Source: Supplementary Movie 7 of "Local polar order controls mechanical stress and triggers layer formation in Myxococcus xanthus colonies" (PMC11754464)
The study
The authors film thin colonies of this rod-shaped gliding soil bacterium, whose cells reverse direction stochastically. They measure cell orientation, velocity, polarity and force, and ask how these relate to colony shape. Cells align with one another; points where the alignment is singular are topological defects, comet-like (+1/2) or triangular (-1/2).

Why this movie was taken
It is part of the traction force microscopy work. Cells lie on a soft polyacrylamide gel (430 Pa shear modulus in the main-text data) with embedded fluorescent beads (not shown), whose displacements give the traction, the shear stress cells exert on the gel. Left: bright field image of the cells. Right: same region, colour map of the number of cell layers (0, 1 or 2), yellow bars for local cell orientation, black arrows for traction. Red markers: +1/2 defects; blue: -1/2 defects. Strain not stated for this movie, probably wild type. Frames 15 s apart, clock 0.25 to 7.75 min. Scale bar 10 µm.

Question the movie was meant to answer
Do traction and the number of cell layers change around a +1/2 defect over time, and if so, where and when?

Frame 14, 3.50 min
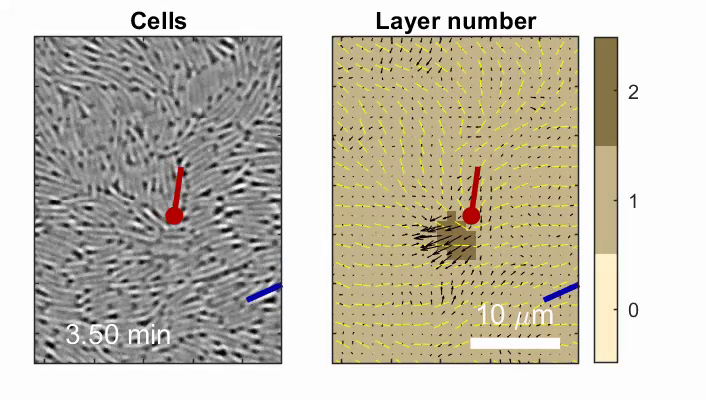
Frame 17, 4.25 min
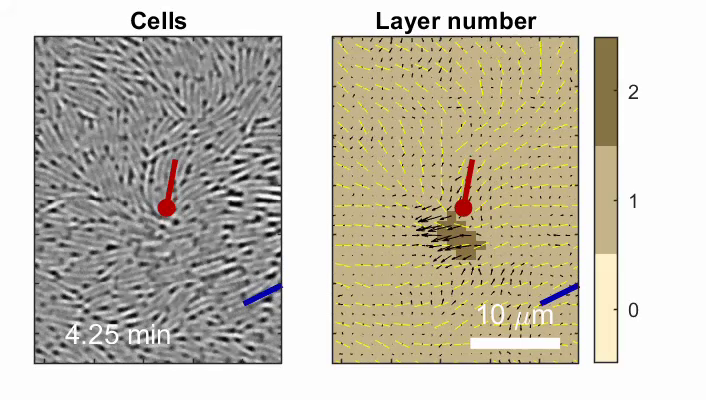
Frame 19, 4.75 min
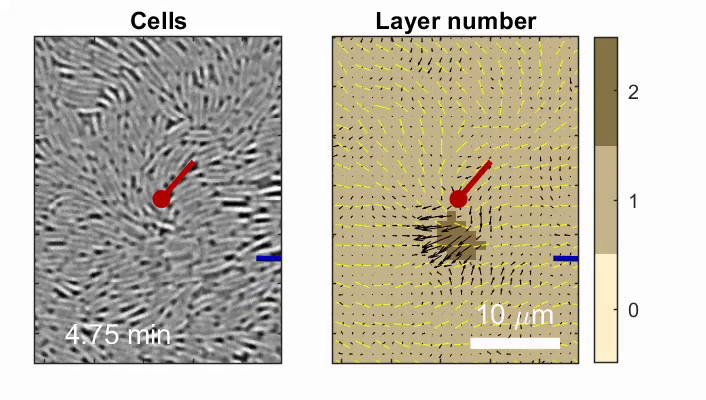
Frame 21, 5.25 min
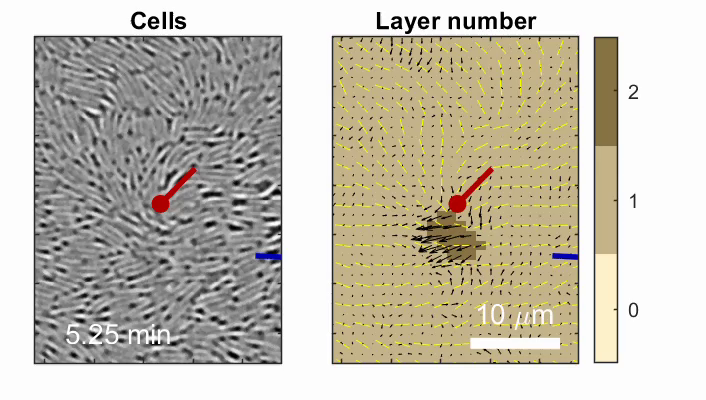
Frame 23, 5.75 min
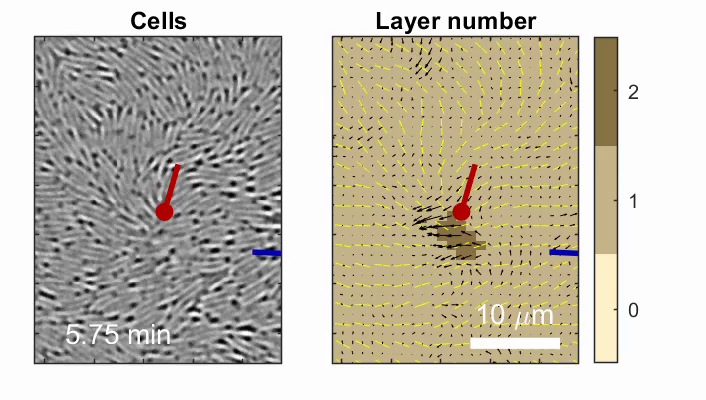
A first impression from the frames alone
The core stalls and backs up beside a large stack, then makes a steady headward run as stacking weakens. In the frames, the core makes no net headward progress while the stack is large and sits tailward of its 3.50 min position for much of 4.25-5.50 min. After the first collapse it shifts headward at every step from 6.25 to 7.75 min, about 3 µm in total, into the former stack area. The notes report these shifts separately and do not join them into one run. The run continues through the smaller 6.75-7.25 min stack. Inference: a large second layer may obstruct or reverse self-propulsion of the defect, and its loss frees the core. Alternatively, the advancing core could remove the stack, or changing orientation in the double layer could bias where the core is detected.

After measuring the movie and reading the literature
Defect core's late run: stack control not shown
In one film of gliding bacteria the centre of a comet-shaped alignment fault moves about 3 micrometres forward late on, but it was just as stalled before any second cell layer formed and kept advancing while that layer partly regrew, so the film does not show that the pile of cells held it back.

Two tests the claim needs could not be run: many defects with layer maps, and orientation from the bottom layer only. Everything here rests on one defect and 28 steps.

A +1/2 defect in a Myxococcus sheet creeps head-first on average, and cells tend to pile up there. The first reader saw the core stall and retreat beside a large pile, then run forward as it weakened, and suggested the pile blocks the defect.

The late run is seen. From 6.25 to 7.75 min the core moves 3.3 µm headward, 6 of 6 steps. Redetection from bright field gives 3.8-4.3 µm at two scales; the coarsest agrees until the last frame. Nothing drifts.

The retreat is weak. The marker falls back 1.3 µm between frames 14 and 22; my detection gives 0.2-0.45 µm, or a slight advance.

The stall is real but not specific. With little or no pile (frames 1-12) the core averages -0.08 µm/min, with a large pile 0.05 (p=0.88). During the run the pile regrows from 113 to 646 px without stopping the core. Over all steps velocity is unrelated to pile area (rho 0.02).

Some numbers go the other way. Late steps are faster than earlier ones (1.94 µm/min; post hoc p=0.03 and 0.06). Within the reader's window the correlation is -0.35 (n=18, p=0.16). Pile area correlates with speed 6-8 frames later (rho up to 0.55), one of 17 uncorrected lags in smooth series. Shuffled steps reach a similar advance in 7-10% of cases. I read this as a suggestive late speed-up whose cause is untested.

Other movies are partial controls. In monolayer Movie 6, 9 of 55 windows of 1.5 min retreat at least 1.3 µm, so retreat needs no pile; none of 55 advances 3.3 µm. In Movie 5, 6 of 47 do, beside a growing layer lying mostly behind and around the core.

The source's Fig. 3e shows the growth of this pile but stops before the run. Fig. S7f already plots forward core velocity as a broad distribution with a tailward part. Figs S3, S4 and 4 do not relate core motion to pile area. The nearest outside paper, myoblast bilayers at stationary +1/2 defects, has immobility first.

Conclusion: ordinary fluctuating core motion is most likely (about 70%); its driver is inferred, not measured. Obstruction by the pile stays at about 10%, a question for the authors' full defect set.

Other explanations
(a) Large second layer obstructs the core, loss frees it: about 10%. For: fastest motion follows first collapse; in-window rho -0.35 (p=0.16). Against: equal stall before the stack; run through regrowth; overall rho 0.02. 
(b) Advancing core removes the stack: about 3%. Against: stack falls 1021 to 138 px (f22-25) with only 3.4 px net headward core motion. 
(c) Two-layer texture biases detection tailward: about 10%, for the 'backing up' only; excursion shrinks from 1.3 to 0.2-0.45 µm or reverses with smoothing. Cannot make the late run. 
(d) A common cause, e.g. a change in cell influx that both thins the stack and moves the core: about 7%; untested. 
(e) Drift: rejected.

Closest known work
PMC11754464 (source, opened): same event and the core-velocity distribution (Fig. S7f); not core velocity vs stack. PMC10019763 (opened, nearest outside): myoblast bilayers nucleate at stationary +1/2 defects (14 of 15 final stationary defects gave a crisscross bilayer); same link of immobility and layering, but immobility comes first and depends on secreted matrix. PMC11135144 (opened): +1/2 defects self-propel in multilayered swarms with strongly coupled layers; no stack-induced stall in passages read. PMC8791053, PMC9929493 (abstracts only): friction and activity-jump effects on +1/2 motion. Copenhagen et al. 2021 not opened. Left as new: only the untested link of core speed to stack area.

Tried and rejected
Run: marker tracking (both panels), stack area, axial velocity on two axes, same-time and lagged correlation (-8 to +8 frames), step shuffling, circular shift, phase comparison, own core detection at three scales, drift, tracking in Movies 5 and 6. Could not be run, and needed for the claim: many defects with a layer map; bottom-layer-only orientation (layers not separable in bright field). Local cell flow by block matching had correlation about 0.5 and shifts 0-1.5 px, so was not used. Movie 1 has no layer map, Movie 4 no defect markers. Correction to my first version: on the defect axis 6, not 7, successive headward steps; Movie 6 matches the retreat but not the full run.

